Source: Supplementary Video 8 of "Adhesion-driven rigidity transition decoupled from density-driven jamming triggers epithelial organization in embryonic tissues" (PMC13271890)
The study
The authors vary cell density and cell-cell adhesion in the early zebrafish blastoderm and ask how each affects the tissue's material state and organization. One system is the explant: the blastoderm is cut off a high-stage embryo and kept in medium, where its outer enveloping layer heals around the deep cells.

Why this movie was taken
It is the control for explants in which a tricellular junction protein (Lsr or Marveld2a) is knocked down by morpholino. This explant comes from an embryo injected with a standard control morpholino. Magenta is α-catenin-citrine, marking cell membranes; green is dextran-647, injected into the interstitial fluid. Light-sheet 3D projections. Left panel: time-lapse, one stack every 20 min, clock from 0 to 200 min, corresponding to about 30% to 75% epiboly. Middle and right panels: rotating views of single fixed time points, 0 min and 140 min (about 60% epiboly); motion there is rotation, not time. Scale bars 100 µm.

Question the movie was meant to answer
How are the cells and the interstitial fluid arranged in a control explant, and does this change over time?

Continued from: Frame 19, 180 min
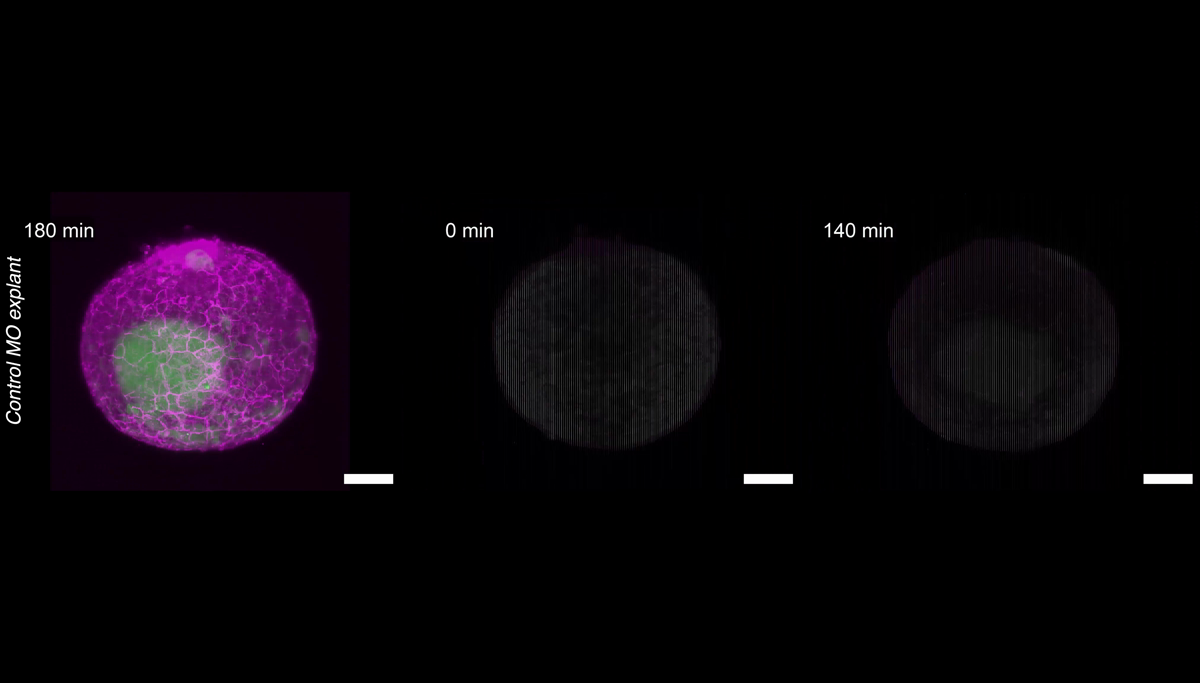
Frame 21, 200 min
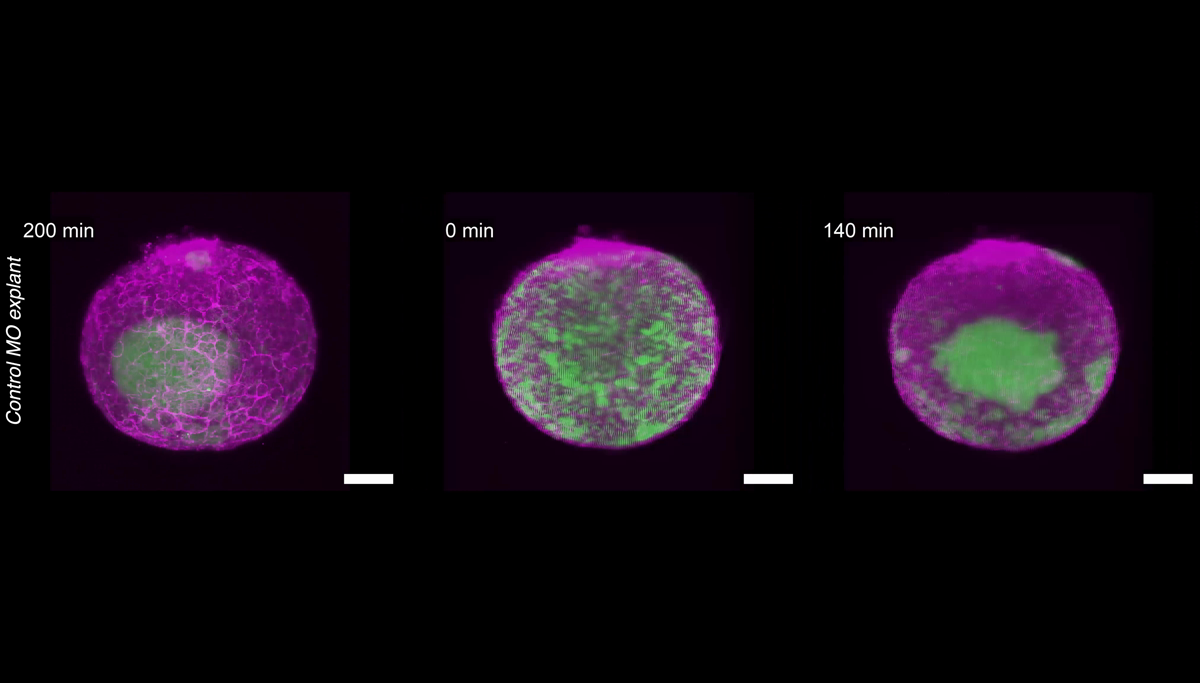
The separated state holds to the end of the time-lapse: one internal fluid cavity, now about 230–250 µm wide and 200 µm high, stays in the same place, and deep cells have not refilled it. Its outline is the most even so far, and its projected area is still rising by about 8%, so it had not fully settled. Its dextran is paler again, but the explant's size and the EVL net are unchanged, so bleaching or dilution remains likelier than a large leak. The pocket beside the healed patch persists.

The fixed-time views, turned so that EVL outlines no longer dominate, compare the endpoints: at 0 min dextran fills small gaps throughout much of the tissue; by 140 min it fills one broad lumen, off-centre but surrounded on all visible sides by dextran-poor cells, with small pockets left nearer the surface. From the side, the lumen's border has a few broad bulges about 100 µm apart and 10 µm high, several cells wide, so groups of cells rather than single ones probably shape it. Overall, the control supports coarsening, probably adhesion-driven, within a sealed epithelium, though adhesion itself was not tested here.

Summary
The explant is a mass of deep cells bathed in interstitial fluid and enclosed by the enveloping layer (EVL), whose seal should keep fluid inside. At 0 min, dextran filled many small gaps throughout the deep cells. By 20–40 min, cells near the presumed healed pole and along the flanks had lost many of these gaps, and dextran signal became patchy. By 60 min, fluid occupied broad, interconnected pools. By 80 min, one pool dominated. It gathered into a compact body with a side arm by 100 min, widened to just over 200 µm by 120–140 min while side pools faded, and kept growing slowly to about 230–250 µm at 200 min. Turned views at 140 min show that it is an internal lumen, surrounded by deep cells.

Deep-cell adhesion probably closes narrow gaps and drives fluid into wider spaces, which grow as neighbours empty; coarsening by pressure differences has been modelled for other embryonic cavities (PMC8445475). Directed cell migration could also displace fluid; other work reports this for zebrafish mesendoderm. The EVL net stayed unbroken and explant size was steady, which argues against a large leak. Mean dextran signal fell throughout, to about 40% of its start, through some mixture of gathering into one place, bleaching, dilution and loss.

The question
In this control explant, fluid is first dispersed between loosely packed deep cells and then segregates into one large, off-centre lumen inside the tissue, surrounded by tightly packed, dextran-poor cells. The movie answers clearly that arrangement changes. Time-lapse frames at 0, 60, 80 and 140 min show dispersal, pooling, dominance and near-complete separation; 160–200 min show that it persists. The turned views at 0 and 140 min confirm the contrast inside the tissue. The answer is partial for mechanism and fluid volume: projections every 20 min cannot separate drainage from fusion or cell migration. This is one explant, but the uninjected explant in a companion movie also forms a single internal lumen. In the companion knockdowns, one explant each, Lsr morpholino leaves fluid in scattered pockets and dextran falls to under a tenth of its start, while Marveld2a morpholino gives several smaller pools. This fits a need for tricellular sealing, though the movies alone cannot say whether EVL or deep-cell contacts matter.

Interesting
The lumen forms inside the tissue but off-centre, displaced by about a third of the explant's radius toward one flank and away from the presumed healed pole, and stays there. Its site could reflect regional differences in adhesion, cell fate or migration, or chance. The position is clear; its cause is unknown. Several explants with a mesendoderm reporter, and with Nodal signalling blocked, would show whether the site is predictable.

A pocket about 45 µm across near the healed pole, distinct by 40 min and close to the surface, persists while most others empty, and fades less than the lumen late on. It may be disconnected by tight contacts, or wound healing may have trapped it. Persistence is fairly certain, isolation is not. Photoactivating a caged dextran in the lumen would test exchange.

At 140 min the lumen's border seen from the side has a few broad bulges, several cells wide. Groups of bordering cells may push in, or the tissue may resist smoothing because it is solid-like. I am confident of the bulges but not their cause. Fast imaging of membrane and myosin in bordering cells, with contractility inhibited, would distinguish active pushing from slow relaxation.

